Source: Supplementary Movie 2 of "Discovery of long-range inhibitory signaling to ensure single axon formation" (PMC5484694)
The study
The authors use cultured mouse hippocampal neurons to ask how a young neuron comes to have a single axon while its other processes, called minor neurites, become dendrites. They apply factors to a chosen part of one neuron from a micropipette and film it.

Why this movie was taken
It is the treated case, paired with a control movie in which buffer (PBS) was applied. A hippocampal neuron at 3 days in vitro was loaded with the calcium indicator dye Cal-520, and the growth factor neurotrophin-3 (NT-3) was applied locally to the axon terminal. One panel, one fluorescence channel in pseudocolour representing calcium concentration; no colour bar is shown in the two frames seen. The printed clock runs from 00:00 to 01:10, read here as minutes:seconds. The caption states a frame every 2 s; the file has 29 frames, about 2.5 s apart on average. In the frames seen, the pipette, axon and start of application are not marked, and there is no scale bar.

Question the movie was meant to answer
Does calcium in the neuron change during local NT-3 application, and if so, where and when?

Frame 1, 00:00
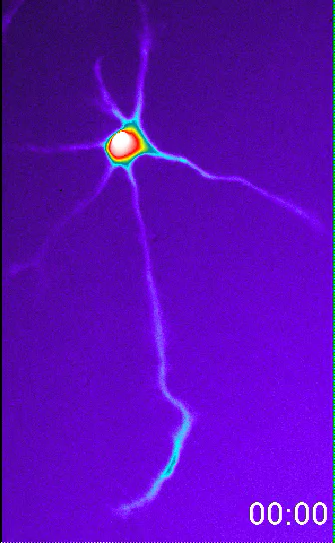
This young hippocampal neuron is breaking its symmetry: one process is becoming the axon, while the others are minor neurites that should later become dendrites. Six processes leave the cell body, and the longest, with a curved far end, is probably the axon, although a second is also fairly long. To stay polarized, the cell must let one process grow while restraining the rest, so the axon tip may need to communicate with the soma and its sister neurites. Calcium is a candidate messenger. In other neurons NT-3 binds TrkC, which can activate PLCγ and release calcium from the ER through IP3 receptors; calcium can also enter through membrane channels. Applying NT-3 at the axon terminal tests whether a local stimulus stays local or reaches the soma.

At this first time point, Cal-520 signal is strongest in the soma, falls steeply into the neurite bases, and is weak along most shafts. The distal stretch of the presumed axon is brighter than its own proximal shaft. Cal-520 is a single-wavelength dye, so the thick soma, and perhaps a thicker distal axon, would look brighter even at equal calcium. Because application onset is unmarked, I take this as a provisional baseline; only changes over time within each region can reveal a response.

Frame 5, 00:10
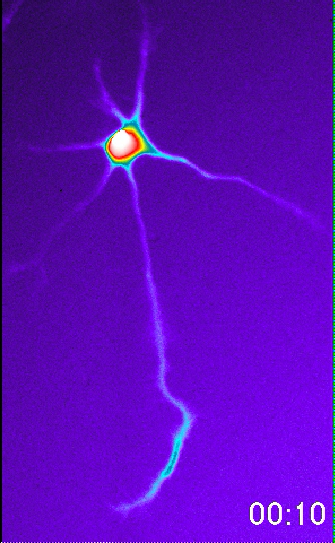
The neuron holds its calcium steady over these first 10 s. Cal-520 signal in the soma, the neurite bases, the shafts and the distal stretch of the presumed axon varies no more than it does between neighbouring frames, and no rise starts at the axon tip or travels toward the cell body. The centre of the soma sits at the top of the display scale and could hide a small increase, but the graded rim around it and the neurite roots keep the same extent, which argues against a sizeable somatic rise.

This steadiness probably reflects pumps and exchangers balancing a slow leak of calcium into the cytosol. The brighter distal axon therefore looks like a standing feature, such as local thickness or a maintained higher calcium level, not a passing transient. Either NT-3 has not yet reached the terminal, or its receptor signalling has not yet produced a detectable calcium rise; without a marked onset, these cannot be separated.

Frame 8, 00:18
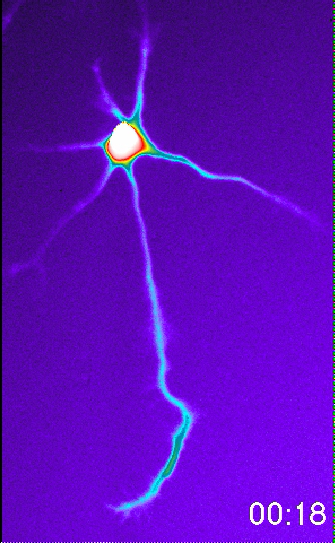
The neuron's calcium now rises almost everywhere at once. By 00:18 Cal-520 signal is higher in the soma, the roots of several minor neurites, the second-longest process, the presumed axon's shaft and its distal stretch. The soma's top-of-scale area has widened well beyond its 00:10 extent. A smaller rise, also in both soma and axon, appeared at 00:12 and was gone by 00:16, so this could be the larger of two brief transients or the start of a sustained increase. The surroundings stay about equally bright, which argues against a simple illumination change.

No front is seen moving from axon tip to soma; any spread was faster than the gap of about 2 s between frames. Such near-synchrony fits membrane depolarization opening voltage-gated calcium channels throughout the cell better than calcium diffusing from the tip, though a fast regenerative wave of ER release remains possible. NT-3 may have triggered this, but spontaneous activity could look the same.

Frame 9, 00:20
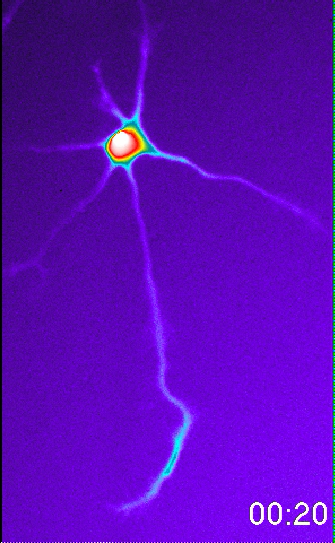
The neuron clears most of its calcium rise within about 2 s, which settles the question left at 00:18: this was a brief transient, not the start of a sustained increase. Cal-520 signal drops together in the soma, the neurite roots, the second-longest process and the whole presumed axon, while the surroundings barely change. The soma's top-of-scale area shrinks sharply but persists, so its true peak and any small residue stay hidden.

The calcium source must have shut off quickly, with plasma-membrane pumps, sodium-calcium exchange and ER uptake probably removing the load. A rapid, cell-wide fall fits a short depolarization, perhaps a few spikes, closing its calcium channels; IP3-driven release often lasts longer, though it is not excluded. The distal axon falls too but stays brighter than its shaft, supporting a standing difference there over calcium trapped at an NT-3-stimulated tip. Whether NT-3 triggered the transient remains open.

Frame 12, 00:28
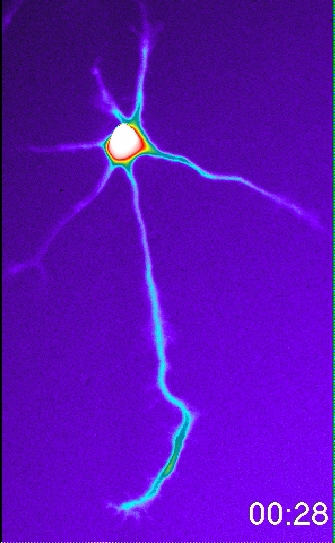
The neuron fires off another cell-wide calcium rise, so the earlier transient was not a one-off. Calcium stays low through 00:24, edges up in both the soma and distal axon at 00:26, then climbs steeply by 00:28 in the soma, the minor neurites, the second-longest process and the whole presumed axon. The small early step appears at both ends of the axon within one frame, so it does not show whether the signal began at the tip or the soma.

Recurrence after full recovery again suggests repeated depolarizations opening calcium channels, although pulses of ER release could also repeat. The axon's middle and distal stretches reach higher signal than its proximal shaft, perhaps from more channels or greater thickness there. Fine filopodia now show at the axon tip, probably revealed by brighter Cal-520 rather than newly grown. NT-3 could be driving these repeats: the neuron in the paired PBS movie shows no cell-wide transient at all. One control cell cannot exclude spontaneous firing in this one.

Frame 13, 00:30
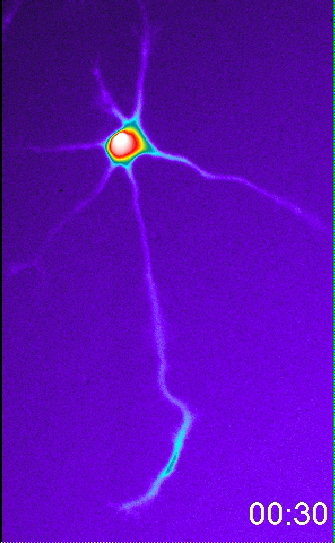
The neuron ends its second large calcium transient as quickly as the first, clearing most of the rise within about 2 s. Cal-520 signal falls together in the soma, all the visible neurites and the whole presumed axon, with no retreating front, so the calcium source probably shut off cell-wide. Two brief pulses about 10 s apart, each with rapid recovery, again fit short bursts of depolarization, though repeated ER release is still possible.

The thin shafts fade almost to the level of their surroundings, while the soma and part of the distal axon stay brighter. Thin processes have more membrane pumps per volume and should clear calcium faster, but thickness alone could also explain this pattern. The distal axon was also the brighter stretch before the transients, so its remaining signal is not evidence of a local NT-3 response. The tip filopodia fade with the calcium signal, supporting the view that brighter dye had revealed them rather than new growth.

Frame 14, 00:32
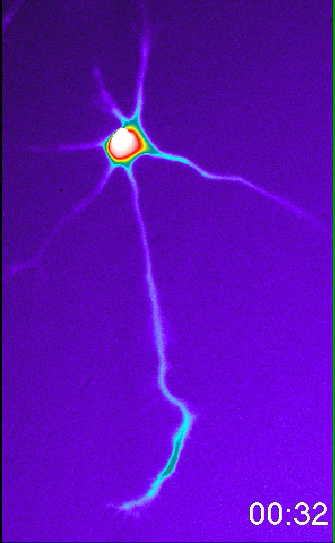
The neuron raises its calcium again, only about 2 s after clearing the second large transient. Cal-520 signal increases together in the soma, where the top-of-scale area widens, in the root and proximal shaft of the second-longest process, in the upper minor neurite's base, and along the presumed axon into its distal stretch. The surroundings barely change, so illumination is an unlikely cause. The rise is modest in the thin shafts, and with frames 2 s apart it could be the start of a larger transient, a small one, or the tail of a peak missed between frames.

The roughly 10 s spacing of the two large pulses therefore does not mean the cell stays quiet between them. Renewed, probably weaker depolarization, such as a few more spikes, would explain a rise at both ends of the axon within one frame, though repeated ER release is still possible. No tip-first front appears, so an NT-3 trigger at the terminal remains unproven.

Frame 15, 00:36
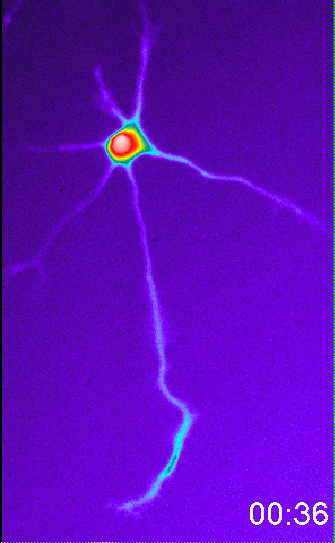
The neuron lets its calcium fall again by 00:36, so the rise at 00:32 did not become a sustained increase. Cal-520 signal drops clearly in the soma, whose centre is now just below the top of the scale, and in the proximal second-longest process. The presumed axon's distal stretch and tip fall by a similar share, losing roughly two thirds of what they gained at 00:32, while the middle of the axon gives back less. A larger peak between the two times shown cannot be excluded.

Unlike the two earlier falls, this one is uneven. The far ends of several minor neurites and of the second-longest process are slightly easier to see, even as the soma dims below its earlier resting level. These neurites could be holding or gaining a little calcium, but a small focus shift toward the thin processes could give the same pattern and exaggerate the somatic fall. Pumps and ER uptake are probably clearing the load after depolarization stops. The axon tip recovers along with the rest, so it shows no local NT-3 response that outlasts the cell-wide one.

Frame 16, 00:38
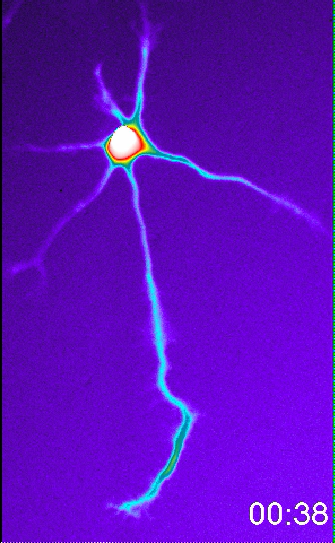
The neuron fires a third large, cell-wide calcium transient, within the 2 s from 00:36 to 00:38. Cal-520 signal climbs in the soma, whose centre is again off the top of the scale, in the roots and shafts of the minor neurites, in the second-longest process and along the whole presumed axon to its tip. Refocusing on the soma should not brighten the thin processes too, so this is very probably a real calcium rise.

The large rises were caught at 00:18, 00:28 and 00:38, hinting at a rhythm of about 10 s with smaller rises between. Repeated bursts of depolarization could pace this, as could cycles of ER release and refilling. The axon's middle and distal stretches again outshine its proximal shaft, but no tip-first front is resolved, so NT-3 as trigger stays unproven. Whatever the source, calcium rises in the minor neurites too, where it could probably engage calcium-dependent kinases.

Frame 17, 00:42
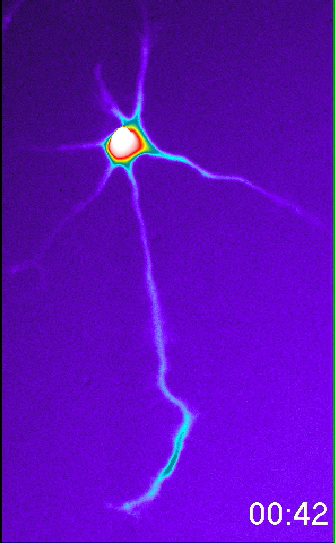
The neuron has come most of the way down from its third large transient by 00:42, but it is not yet at rest. Cal-520 signal has dropped clearly along the minor neurites, the second-longest process and the presumed axon. The soma, the root of the second-longest process and the distal axon all remain above their resting level; the distal axon keeps roughly a third of its rise. The soma appears to keep more, and its centre is still off the top of the scale.

The far ends of two minor neurites nearly merge with their surroundings and are dimmer than they were at rest, which calcium clearance alone would not do. A small focus shift toward the soma probably hides them and exaggerates the difference, so a slower-emptying soma or nucleus is possible but not shown. The balance between soma and axon resembles that of the small rises at 00:12 and 00:32. The earlier large transients largely recovered within about 2 s, so after 4 s this cell may be recovering more slowly, or may have fired a further small rise. The distal axon remains brighter than its shaft, as at baseline, so it gives no evidence of a local NT-3 response.

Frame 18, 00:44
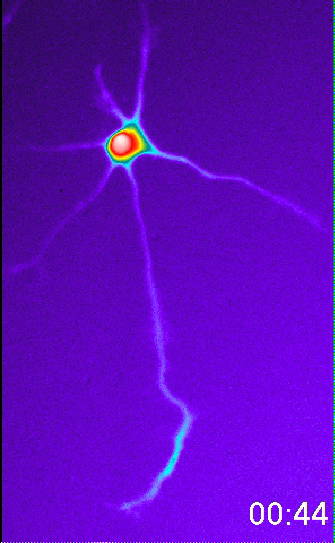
The neuron finishes recovering from its third large transient by 00:44, and soma and axon do so together. Cal-520 signal falls until the somatic centre sits just below the top of the scale, much as it did at 00:36, so the soma is not accumulating calcium from one transient to the next. The root of the second-longest process and the distal axon dim in the same interval, with no front between them, and both end slightly below their level before the transients began. Plasma-membrane pumps, sodium-calcium exchange and ER uptake are probably removing the load now that its source has closed.

The far ends of several minor neurites become sharper and easier to see while the soma dims, which points to a small focus shift rather than calcium entering those tips. That shift probably exaggerates the somatic fall, but the thick distal axon falls too, so the recovery is real. The distal axon still outshines its shaft, as at baseline, so no local NT-3 response is resolved.

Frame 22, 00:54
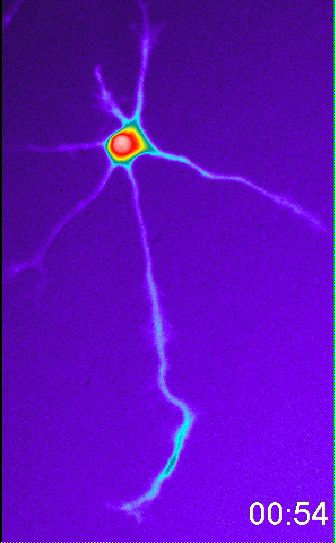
The neuron raises its calcium again by 00:54, modestly and throughout the cell. At 00:50 soma, axon and neurites had sunk to their lowest level so far. From there, Cal-520 signal rises in the minor neurites, the second-longest process, the whole presumed axon and the soma, whose bright zone widens about as much as it did in the small rise at 00:32, although its centre stays slightly below its 00:44 level. Weak depolarization, such as a few spikes, could explain a small rise everywhere.

The far ends of the processes gain most in proportion, and tip filopodia and fine side branches look sharper. Calcium entry through the membrane would raise calcium most in thin processes, with their high surface-to-volume ratio, but a focus shift toward them would give the same bias. At 00:48 only the soma brightened clearly while the thin processes blurred, so focus may explain that change. No large cell-wide transient was caught there, which weakens my earlier suggestion of a 10 s rhythm. The distal axon rises along with the other processes and no tip-first spread is seen, so an NT-3 trigger remains unproven.

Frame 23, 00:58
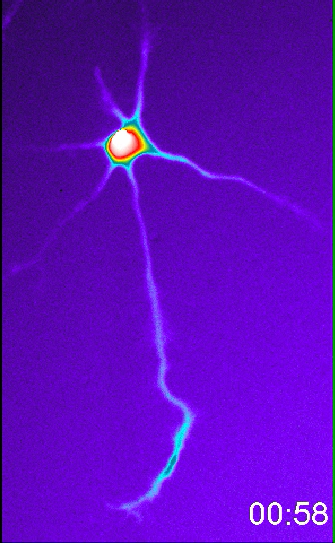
The neuron still holds a modest calcium rise at 00:58, but the view of it has changed. Cal-520 signal is now higher in the soma: its centre is off the top of the scale again and the high-signal zone around it is clearly wider than at 00:54. The thick distal axon stays level and the root of the second-longest process falls only slightly, so both remain well above their 00:50 low. Here the far ends of the minor neurites and of the second-longest process fade and blur, and the axon tip dims a little, whereas in the large transients soma and neurites brightened together.

A focus shift back toward the thick soma could produce this opposite change, as suspected at 00:48, so the brighter soma is weak evidence for another calcium pulse. A real somatic rise is still possible, for example if calcium clears more slowly from the thick soma and nucleus than from the thin processes, or if a further small event fell in the 4 s between frames. The distal axon stays brighter than its proximal shaft, as at baseline, so nothing here indicates a signal from an NT-3-stimulated tip reaching the soma.

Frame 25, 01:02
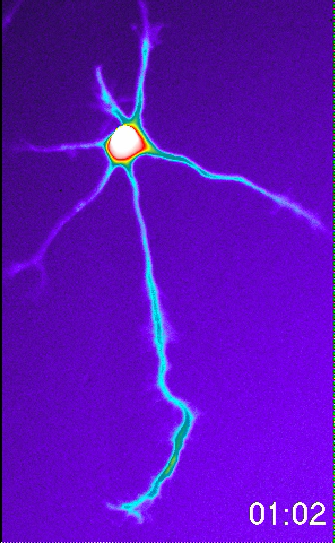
The neuron fires a fourth large, cell-wide calcium transient, and it does so from a low starting point. At 01:00 Cal-520 signal had fallen in the soma and dimmed slightly in the distal axon. By 01:02 it has jumped in the soma, all the minor neurites, the second-longest process and the whole presumed axon to its tip. The surroundings stay level, and because soma and thin processes brighten together, refocusing alone cannot explain it. The processes, above all the minor neurites and the far part of the second-longest process, reach their highest signal so far, while the soma's clipped area is no larger than at 00:18. More calcium may have entered, but sharper focus on the processes probably adds to it.

The somatic brightening at 00:58 had already faded by 01:00, so it was not a ramp into this event. No large transient was caught between 00:38 and 01:02, so the 10 s rhythm I suggested earlier does not hold. Irregular bursts of depolarization opening calcium channels fit better than a fixed ER cycle, though release from stores is not excluded. The distal axon peaks highest among the processes, but it was brighter at baseline too. With no tip-first front resolved, an NT-3 trigger remains unproven.

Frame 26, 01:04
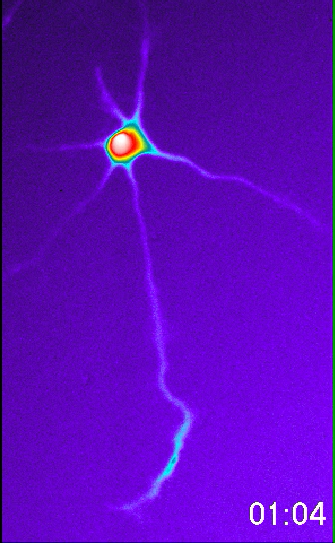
The neuron shuts off its fourth large calcium transient within about 2 s, about as quickly as the first two. Cal-520 signal falls together in the soma, every minor neurite, the second-longest process and the whole presumed axon, with no front retreating in either direction. The thin processes look slightly blurred, so focus may exaggerate their fading, but the soma's large drop, back to about its 01:00 level, confirms a real fall. After more than 20 s without a large transient, the same fast recovery suggests that clearance remains intact and that each calcium source opens only briefly, as expected for short bursts of depolarization.

The soma's brightest part is off-centre, on the side away from the second-longest process. It sat there at the start of the movie too, so it is probably a standing feature, such as the nucleus or the thickest part of the cell, rather than calcium left over from this transient. The distal axon again stays brighter than its shaft, as before the transients, so no lasting local NT-3 response is resolved.

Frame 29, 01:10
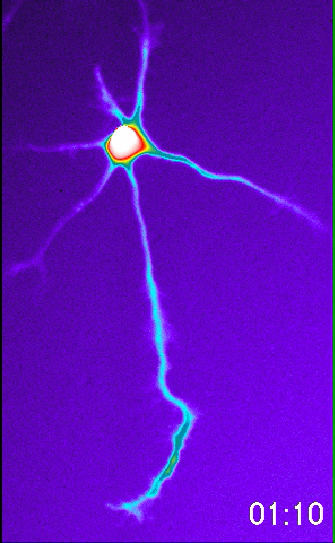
The neuron fires a fifth large, cell-wide calcium transient between 01:08 and 01:10, from its lowest somatic signal of the movie. From 01:04 to 01:08 Cal-520 signal keeps sliding in the soma until even its centre lies well below the top of the scale, while the neurites and axon stay low and nearly level. The soma had already returned to about its pre-transient level by 01:04, so this slide is not simply the tail of the fourth transient. Stronger extrusion after the burst, gradual dye bleaching and a small focus shift away from the soma could each contribute.

By 01:10 the soma, every minor neurite, the second-longest process and the whole presumed axon brighten together against steady surroundings, again fitting depolarization opening calcium channels, though fast ER release remains possible. The gap of about 8 s, after one of 24 s, supports irregular bursts. The movie ends during this rise, so its recovery is unseen. Signals reach the whole cell, and the neuron in the paired PBS movie shows none like them, which favours a role for NT-3. With one cell of each kind and no resolved tip-first front, that link is supported rather than proven.

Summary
This young neuron has several minor neurites and one long process, presumably its axon, all sharing one cytoplasm and membrane, so a brief signal can reach every branch. Cal-520 shows calcium steady through 00:10, a small rise at 00:12, then large cell-wide rises caught at 00:18, 00:28, 00:38, 01:02 and 01:10. Smaller rises fell between them (00:32 and 00:54); the somatic brightening at 00:48 and 00:58 may be focus shifts. The first, second and fourth large rises mostly cleared within about 2 s. After the third, soma and axon were both still raised at 00:42 and at rest by 00:44. The movie ends during the fifth. Soma, minor neurites and axon rose within one frame interval, which fits bursts of depolarization opening calcium channels, with pumps and ER uptake probably restoring low calcium. Rapid waves of ER release remain possible. The cell kept its overall shape, with no clear growth.

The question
The movie answers this partly. Calcium does change: after a steady start (00:00 to 00:10), repeated transients involve the soma, minor neurites and whole axon, clearest at 00:18, 00:28, 00:38, 01:02 and 01:10, with falls at 00:20, 00:30 and 01:04. The response is therefore not confined to the terminal. Where each transient starts is unresolved, because both ends of the axon rise between consecutive frames; no tip-to-soma front is seen. The neuron in the paired PBS movie shows no such transient in its 26 frames: its soma stays level and its axon only drifts up with the surroundings. That favours NT-3 as the cause, but it is one cell against one, application onset is unmarked, and spontaneous activity could look alike. A later review describes NT-3-generated calcium waves travelling from the nascent axon to the cell body and activating CaMKI, RhoA and Rho-kinase there to restrain minor neurites [PMC6491837]; this movie shows the cell-wide signal, not that direction or its consequences.

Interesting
First, the large transients are alike in reach and speed but not in size: the processes reach similar signal at 00:28, 00:38 and 01:10, less at 00:18 and most at 01:02. Bursts with different numbers of spikes could do this, and focus probably adds to the 01:02 peak. Moderately sure; test with patch recording, tetrodotoxin, channel blockers or ER depletion, at much faster frame rates.

Second, the distal axon outshines its proximal shaft at rest and during transients. It may be thicker, or have higher calcium or more channels. The difference is clear, its cause is not; test with a ratiometric indicator or a volume dye.

Third, the troughs sink over the movie (00:44 to 01:08 against 00:00 to 00:24) in the soma and also in the distal axon and the root of the second-longest process, by roughly 15 to 20% in these two on the display scale, while the surroundings stay level. Only the thinnest far ends hold steady, perhaps because they come into better focus. Focus drift alone therefore does not explain it; dye bleaching or a lower resting calcium after each burst, for instance by stronger extrusion, could. Low confidence on the cause; test with a calcium-insensitive dye, z-stacks and an unclipped display.

